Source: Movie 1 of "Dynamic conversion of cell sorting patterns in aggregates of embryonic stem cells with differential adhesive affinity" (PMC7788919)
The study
The authors mix mouse embryonic stem (ES) cells that differ in cell-cell adhesion, wild-type and E-cadherin-null, in suspension culture on non-adhesive plastic, and follow where each cell type is found over time.

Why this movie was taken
It is the control mixture, in which both populations are wild-type. GFP-labelled wild-type cells (CFG37, GFP-histone H2B under the beta-actin promoter; green) and unlabelled wild-type cells (RW4; seen only in the grey transmitted-light image) were dispersed to single cells and mixed 1:1. Green therefore reports which line a cell comes from, not a difference in adhesion. Single panel, green over grey, labelled "WT x WT". One frame every 20 min (caption) from 0 to 48 h, 145 frames; the clock reads hours:minutes. Scale bar 100 µm.

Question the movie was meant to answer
When two wild-type populations differing only in label are mixed as single cells, how do they associate over two days, and how are green and unlabelled cells arranged relative to each other?

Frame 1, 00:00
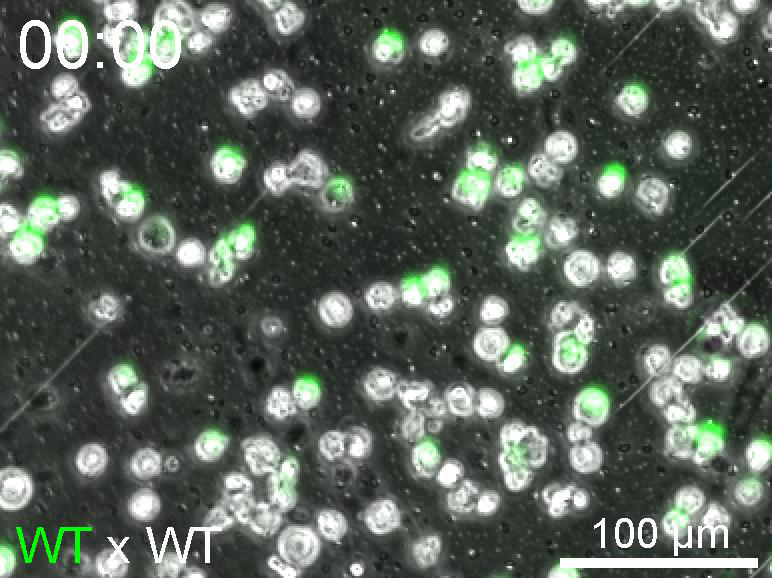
Mouse ES cells are epithelial-like stem cells that hold together mainly through E-cadherin, which binds the same molecule on a neighbour in a calcium-dependent way and links through catenins to the contractile actin cortex. When contacts form, adhesion and reduced cortical tension at the interface normally let them widen, so loose cells compact into smooth aggregates. On non-adhesive plastic the cells have little to grip except each other. Here both lines are wild-type, so GFP reports only lineage. Although it is given as a histone tag, confocal sections of the study's WT plus WT-GFP aggregates show it in cytoplasm as well as nuclei, even in a dividing cell. If adhesion governs sorting, the two lines should join the same aggregates and intermix, as this pair does elsewhere [PMC3925315], setting the baseline for mixtures with E-cadherin-null cells.

At the start the population is largely dispersed. Most cells are round, about 15 µm across and unspread, as expected without substrate attachment. Many already sit in pairs or small clumps, some of one label and some mixed, but individual outlines remain distinct, so these contacts look young or uncompacted. They could be incomplete dissociation, chance settling or early adhesion; one frame cannot separate these. Clearly GFP-positive cells look fewer than half despite 1:1 mixing, perhaps because expression varies or the field is uneven, so unlabelled-looking cells may include dim CFG37 cells. The fluorescence is slightly offset from the cell bodies, so I would not read it as nuclear position.

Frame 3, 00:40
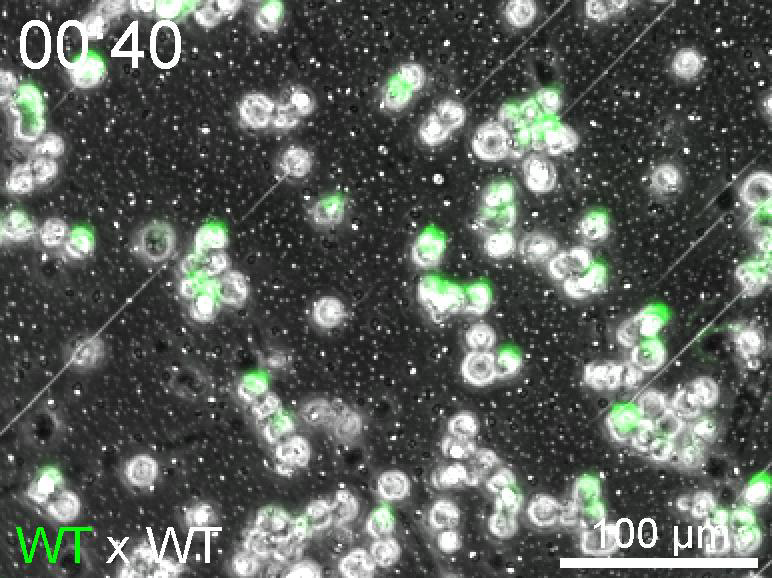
The dispersed cells are now finding one another and sticking, so many singles and pairs have given way to chains and clumps of roughly five to a dozen cells. Cells and whole groups shift by tens of micrometres while scratches in the plastic stay put, so the movement is real. Being round and unspread, they are probably carried mostly by medium currents or rolling rather than crawling; adhesion then decides which encounters last.

One triplet, two unlabelled cells and one H2B-GFP cell, stays together as it shifts, and a small GFP-positive group gains unlabelled neighbours to become a mixed clump. Both lines therefore enter the same groups early, as expected if they adhere alike, though collisions alone could also mix them.

The cells remain round with scalloped group edges, so adhesion has outpaced compaction: early E-cadherin bonds could hold them before the cortex remodels and contacts widen. With 20-minute sampling, some contacts may be brief.

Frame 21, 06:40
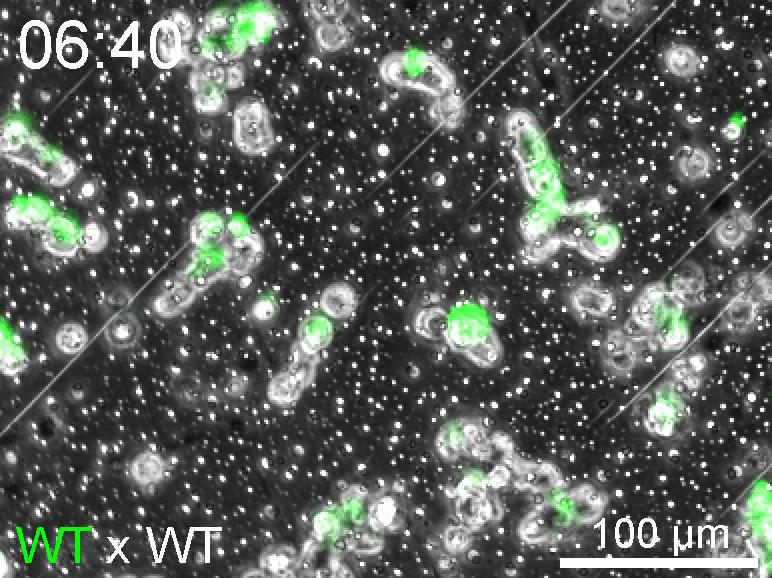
The early clumps are now compacting: in many groups the separate round outlines have given way to a smooth rim shared by several cells. This is what widening E-cadherin contacts and a contractile outer cortex would produce, though neither is imaged. It follows sticking by hours, supporting the earlier view that adhesion outpaced compaction.

Cohesion behaves somewhat like surface tension. The central H2B-GFP-rich clump, still irregular at about 03:40, is nearly spherical by 05:40, while other groups remain elongated or branched, probably because end-to-end chains take longer to round up. Assembly is also reversible: a broad clump opens into strands between 01:40 and 02:40, and a chain reaching toward its right-hand neighbours has pulled back by 06:40, so weak links can still give way.

Both lines share several compacted strands. The GFP-rich ball started GFP-rich and carries unlabelled cells on its side, so it probably reflects local founders rather than sorting. Some single cells remain unattached.

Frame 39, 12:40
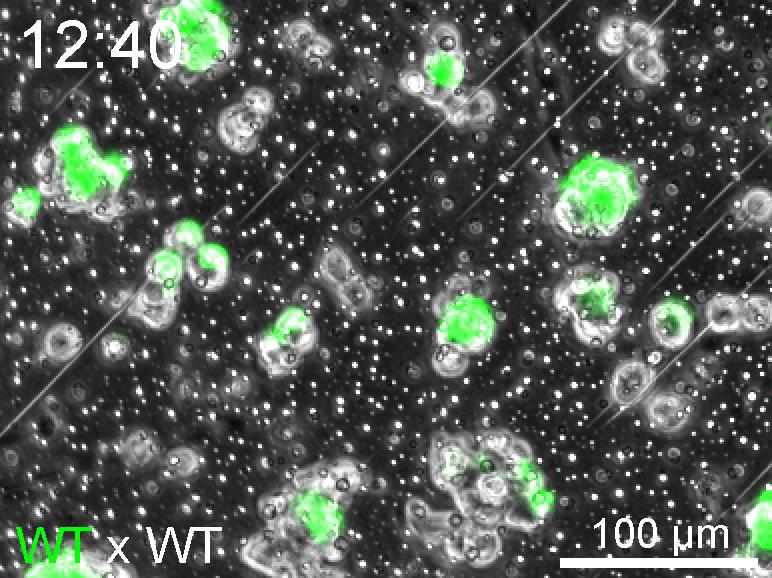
The aggregates are now behaving like slow, viscous droplets: elongated groups shorten and round up as cells exchange neighbours and reduce exposed surface. The GFP-rich strand at upper right, about 75 µm long, becomes two-lobed by 09:40, oval by 10:40, and a ball about 40 µm wide by 12:40. Probably E-cadherin contacts widen inside while outer cortical tension draws the group together. The hours this takes suggest that cells must remodel contacts to move past one another.

Rounding is not one-way. The central ball becomes egg-shaped around 08:40 before rounding again, so its earlier sphere was not a settled state. To its left, a strand that looked smooth at 09:40–10:40 has reopened into distinct lobes.

Both lines still share aggregates, but in coherent GFP-rich patches, often with unlabelled cells at the edge, rather than finely mixed. Local founders and division could explain this, as could an unintended difference between lines; blur in thick clumps may also hide unlabelled cells.

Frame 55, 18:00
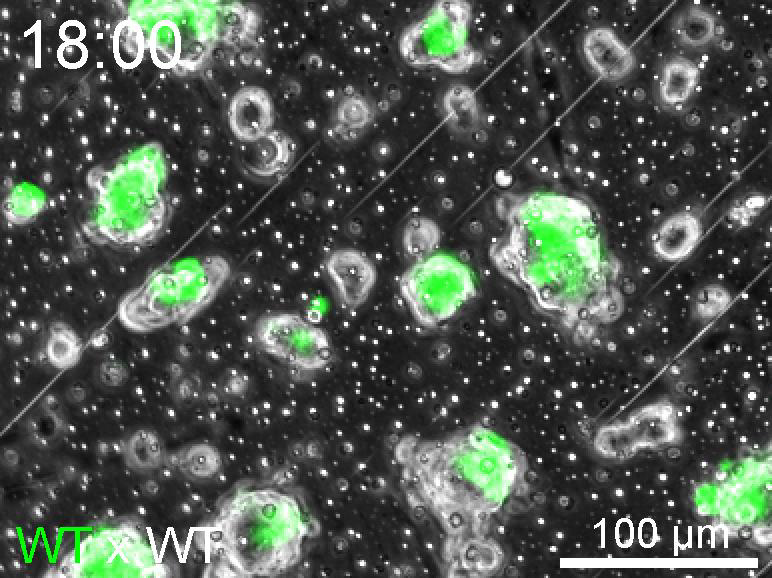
Growth now comes increasingly from whole aggregates fusing, with rounding following each merger. Below the GFP-rich ball at upper right, a mixed clump joins its GFP-positive neighbour by 14:20 and rounds by 15:20; the ball then meets this clump around 17:00, and by 18:00 they form one mass roughly 65 by 75 µm. New E-cadherin contacts probably bridge the two surfaces first, before slower cell rearrangement erases the boundary. The combined outline is still irregular, so that second step is unfinished.

The lobed groups below also consolidate, and two separate unlabelled bodies at lower right become one elongated body. Joining therefore does not depend on the label. A small mixed clump touches an unlabelled pair near 15:20 but separates by 16:20, so contact alone does not ensure fusion.

GFP-rich patches persist inside the mixed aggregates, consistent with fusion joining coherent blocks faster than cells disperse. Unlabelled rims recur, but halo and blur prevent me from calling this sorting.

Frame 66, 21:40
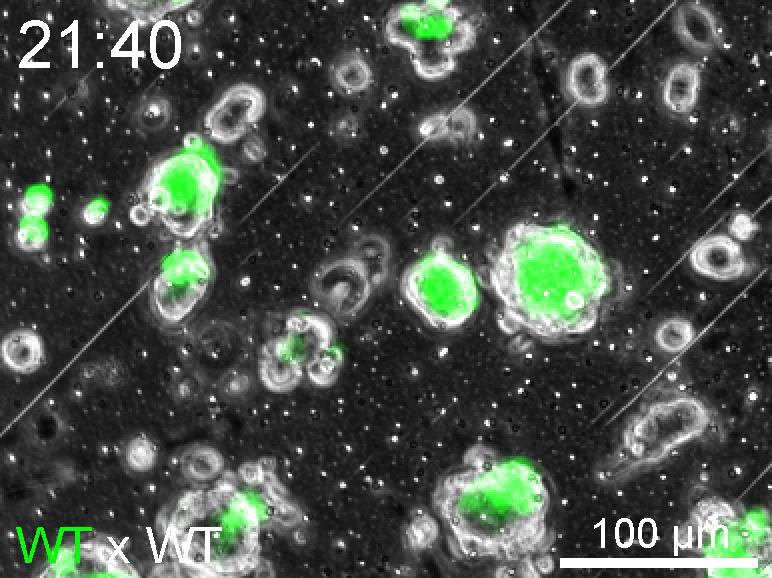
The fused mass at upper right has now nearly finished the slower step of its merger, with its cells rearranging until the old boundary is gone. Its length falls from about 1.5 to 1.2 times its width between 18:00 and 21:00, and it ends about 60 µm across, as expected if surface tension overcomes internal resistance; small lobes still stud its edge. Its H2B-GFP core has an unlabelled rim, though optical overlap could hide cells inside.

Contact still does not guarantee fusion: the two left-hand mixed aggregates meet around 20:00–21:00 but remain distinct at 21:40. Farther right, a small GFP-positive cell stays beside a mixed clump and seems incorporated as a lobe by the end.

At far left, a single GFP-positive body becomes two lobes at 18:40 and two touching cells by 19:00. This is probably division with the daughters staying together, a route by which same-label patches can grow, although an unresolved second cell is possible.

Some cells are probably dying. Beside an upper-left unlabelled body, a thin-walled sphere fades between 18:00 and 21:00; another swells from the lower left-hand aggregate, detaches and fades. Swelling and lysis fit, but large blebs or drift out of focus could look similar. At lower right, the unlabelled body rounds by 19:20, then elongates and grows a tapered tail, perhaps by gripping the plastic.

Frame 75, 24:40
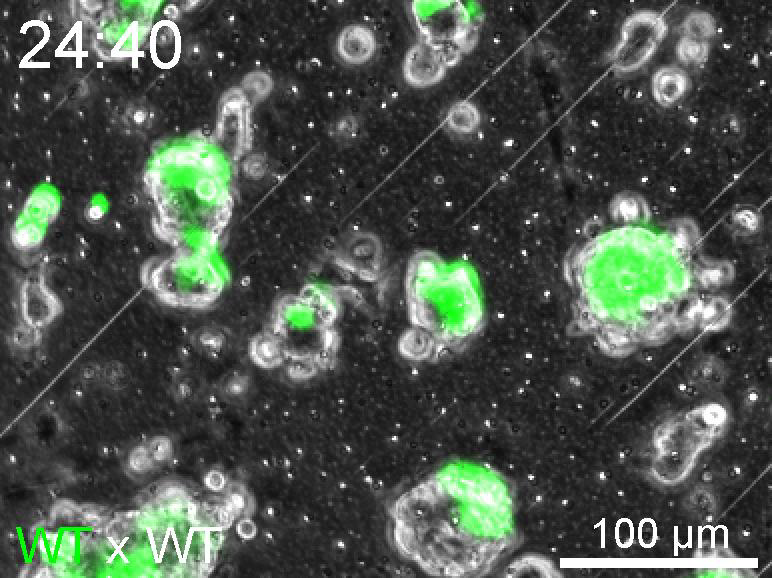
The aggregates are still growing by fusion and by capturing small neighbours. The two left-hand mixed aggregates, separate at 21:40, are now joined by a neck containing H2B-GFP cells. Their earlier contact was therefore probably a delayed merger; cells can bridge the junction well before surface tension widens it. At lower left, two neighbouring aggregates now form one broad mixed mass.

The large GFP-rich ball gains unlabelled lobes as a neighbouring unlabelled group closes in from about 23:20 and touches it by 24:40. Late arrival can thus build an unlabelled rim without sorting. Cells can also rearrange or whole aggregates can turn: in the lower-middle aggregate the GFP-positive patch shifts to one side, and the central GFP-rich aggregate now shows GFP at its exposed edge. Core and rim may therefore partly reflect viewing angle, and neither line is consistently enclosed.

The lower-right unlabelled body loses its tail by 22:40, so any grip on the plastic was brief.

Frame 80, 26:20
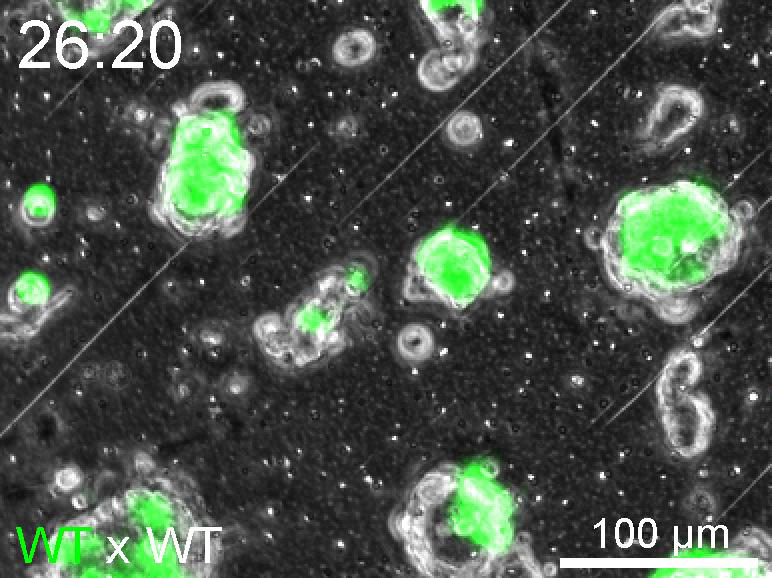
The joined left-hand aggregates now complete their merger quickly: the neck is gone by 25:00, and by 25:40 they form one oval, ending about 25 µm shorter than the original dumbbell. Once a junction is established, cohesion and cortical tension probably pull cells into the neck, although tilting could exaggerate the shortening. Their H2B-GFP patches become one broad domain, so fusion can enlarge same-label blocks without sorting. A neighbouring unlabelled body ends up flattened across the top.

The large GFP-rich ball draws its unlabelled lobes into a smoother rim, supporting late arrival as the source of that rim. Capture remains selective or reversible: the central aggregate rounds up while its unlabelled lobe separates by 25:20.

At far left, the probable sister pair parts by 25:20 as a spread unlabelled group reaches its lower cell, which then stays with that group. Daughters need not remain together, and a cell can exchange a same-label neighbour for one of the other line.

At lower right, unlabelled bodies join, spread into an angular sheet at 25:40, then draw into a curved strand by 26:20. Such rapid reshaping suggests active protrusion and contraction, perhaps with renewed brief grip on the plastic.

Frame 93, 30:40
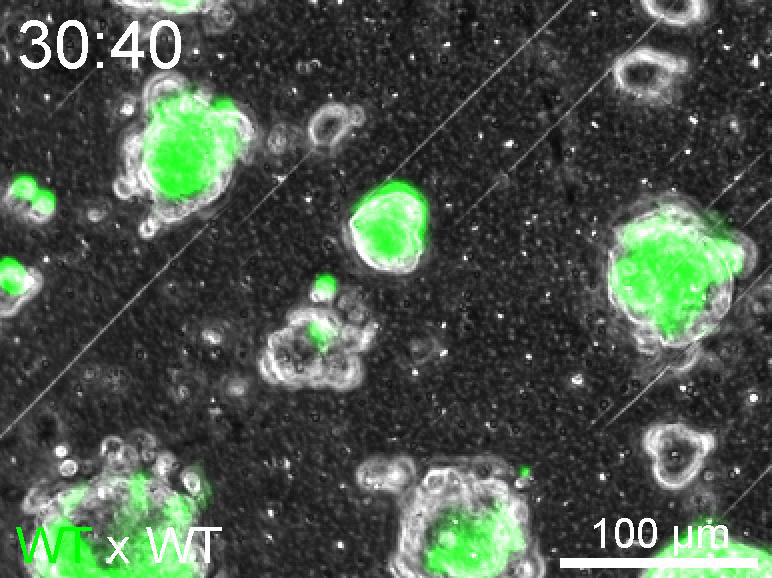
The aggregates keep rounding and capturing neighbours, but their outer cells are visibly less settled than the bulk. The left-hand aggregate takes its unlabelled cap into its rim by about 27:00 and is nearly round by 28:40, then small round lobes stud its surface from 29:20. The bottom-left aggregate also carries loose round bodies. These could be weakly attached cells, cells rounding for division, or dying cells and blebs.

The central GFP-rich aggregate becomes flat-topped and cornered at 29:20–30:00, then rounds by 30:40 as it shifts about 30 µm toward the upper-left aggregate. Other objects do not share this shift, so the aggregate itself moved, perhaps gripping and releasing the plastic, or being rolled or pulled.

The lower-right unlabelled strand splits into two bodies by 27:00, so that join was not a lasting fusion. The upper one stretches against the large GFP-rich ball by about 29:20–30:00 and is nearly absorbed by 30:40, again adding unlabelled cells from outside. Yet GFP reaches that ball's exposed edge at 30:40, so the rim is not a stable enclosure.

At far left, the upper H2B-GFP cell becomes two at 29:40, and the pair stays together. This is probably another division, although a hidden second cell could have emerged; it supports clonal growth of same-label patches.

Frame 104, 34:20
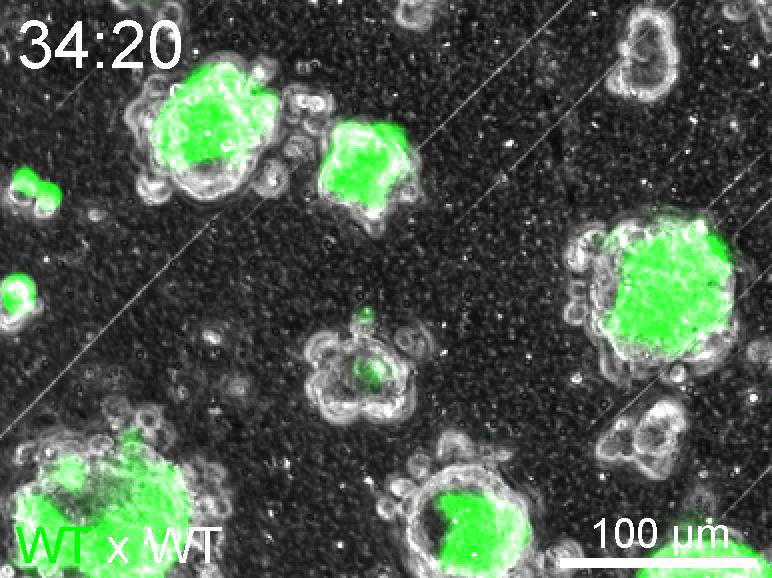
The aggregates are still fusing and rounding, but some now pull against their own surface tension. The central GFP-rich aggregate moves on toward its upper-left neighbour, about 35 µm between 30:40 and 33:20, while an H2B-GFP pair at far left stays put; this is movement of the aggregate, not of the field. It is smoothly rounded at 31:20–32:40, becomes angular again at 33:20 with unlabelled cells drawn out at its corners, and has concave sides and pointed tips by 34:20. Surface tension alone would not make corners; its cells are probably gripping the plastic at a few points while their cortex contracts between them, and traction could also have carried it along. The unlabelled bodies changed shape similarly, so this is not specific to one line.

At upper right, two unlabelled bodies touch by 31:20 and become one elongated body by 32:40, still not round. The upper-left aggregate draws GFP-positive lobes into its mass.

More round bodies now surround the large aggregates. Their separation from the smoother bulk favours shed or dying cells, though loosely attached live cells remain possible.

In the lower-middle aggregate, GFP now fills one side to the edge, with unlabelled cells opposite: mixed ancestry within one aggregate, without consistent enclosure.

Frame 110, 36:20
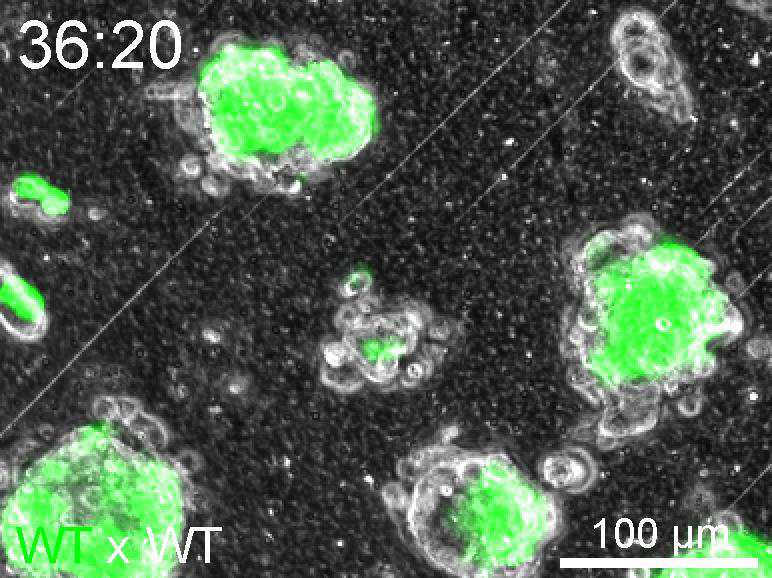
The central GFP-rich aggregate releases its points and fuses with its upper-left neighbour. Its sharp tips are gone by 34:40, so that grip on the plastic, if it was one, lasted little more than an hour, though the outline turns blocky again by 35:20. The two aggregates draw together, with loose round cells still between them at 35:00. They touch by 35:40, share a broad neck by 36:00, and form a two-lobed mass about 90 µm long by 36:20. A junction forming within 20 minutes of contact resembles the earlier upper-right fusion, in contrast to the hours of contact on the left, so bringing receptive surfaces together may often be the slow step. Bridging cells may have helped pull them in, but drift could also have done it. Their H2B-GFP regions join directly, while unlabelled cells remain mainly along the lower and left margins, so chance orientation can again enlarge a same-label block.

The unlabelled body below the large GFP-rich ball reaches its edge, and that ball becomes angular, suggesting uneven contractile tension or renewed grip. The small mixed aggregate in the middle breaks up into granular round bodies, probably from weakened cohesion or cell death. The lower-middle aggregate keeps GFP and unlabelled cells on opposite sides.

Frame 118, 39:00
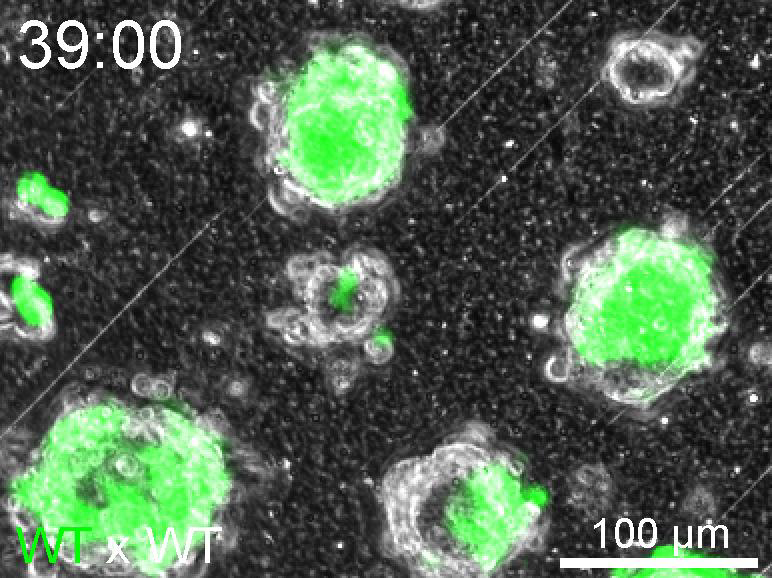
The upper fused aggregate completes its merger fast: the notch between its two lobes is nearly gone by 36:40, and by 39:00 the whole mass, including its unlabelled margin, is close to round at about 80 µm. That margin moves from the lower edge to the left while staying together, so the aggregate probably turned as a unit rather than sorting its cells.

The large GFP-rich ball loses its corners and draws the unlabelled body below it into a smooth cap by about 38:00, again adding unlabelled cells from outside. The bottom-left aggregate shows the reverse layout, H2B-GFP cells around a weakly labelled middle, and the lower-middle one keeps its two sides, so neither line takes a fixed position.

The small middle aggregate regains a shared rim by 38:40, so its earlier break-up was at least partly reversible. Beside the lower-middle aggregate, a round body swells to nearly 40 µm by 37:40 and then fades, which fits lysis.

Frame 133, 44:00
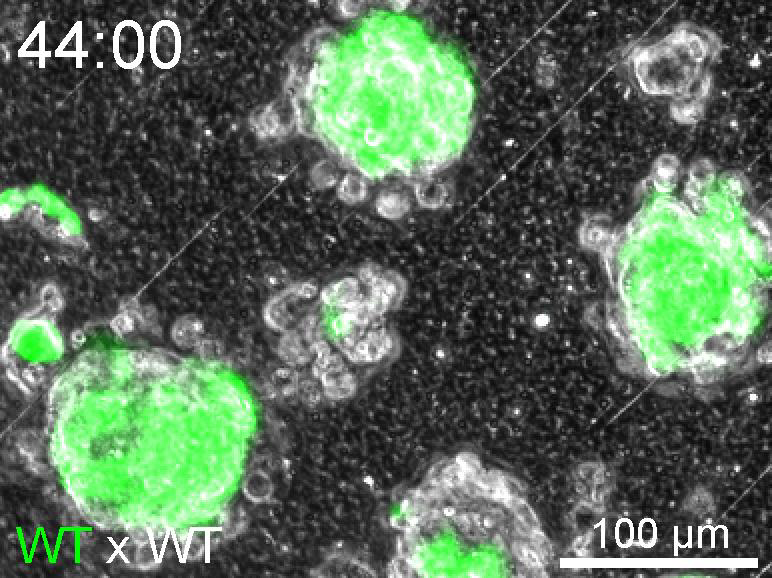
The system is now diverging: the largest aggregates keep compacting while smaller ones and many surfaces loosen, with no new large merger. The bottom-left aggregate, still lobed at 41:20, has a much smoother shared rim by 42:20 and is a compact mass about 100 µm across at 44:00. Its weakly labelled centre shrinks and shifts off-centre, through cell rearrangement, turning or H2B-GFP cells overlying it.

The small middle aggregate breaks up again by 40:00 and remains granular, so its regained rim was only temporary. Death or failing adhesion could explain this. The right-hand ball also becomes ragged as its smooth unlabelled cap gives way to round lobes.

At far left, the H2B-GFP pair becomes three bodies at 41:20, probably another division, and they form a short same-label chain by 44:00. Such a family can lengthen without yet compacting.

In the lower-middle aggregate, the GFP domain swings from the right side to the bottom yet stays coherent, so the group probably turned as a unit. The upper aggregate's unlabelled margin is smooth at 43:20, but by 44:00 GFP reaches much of the edge with round cells beneath; shedding or rotation fits. Unlabelled rims thus remain impermanent, arguing against stable sorting.

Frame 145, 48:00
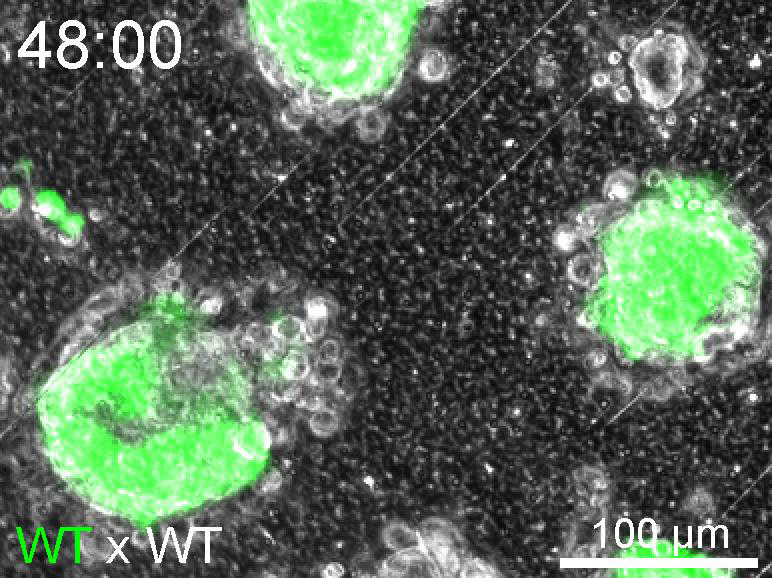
The aggregates end the movie still capturing neighbours, while small, loosely joined groups fall apart. The bottom-left aggregate takes the small H2B-GFP-rich ball beside it into its outline between 44:40 and 46:00, becoming smooth and nearly round. It then turns angular, and by 47:20 its GFP domain is an open C around weakly labelled cells. Tilting, uneven contraction or cell rearrangement could reveal this layout. The granular middle aggregate reaches its flank around 47:20 but stays a heap of round cells, so contact has not yet become fusion.

The upper aggregate regains a smooth unlabelled margin by 45:20, favouring rotation or recapture over permanent shedding at 44:00. The right-hand ball becomes more compact, though loose cells remain. The upper-right unlabelled body shrinks and sheds small round fragments, probably dying.

Across two days, both wild-type lines share aggregates with no consistent inside or outside position. The broad GFP domains show that local proportions differ, probably from founders, division and block fusion, but glow through a thick aggregate would hide unlabelled cells inside them. The same two lines form a checkerboard of intercalated cells at two days [PMC3925315], and confocal sections of this study's WT plus WT-GFP aggregates show close interleaving. Equal adhesion thus probably permits mixing at the scale of single cells, with coarse unevenness left over.

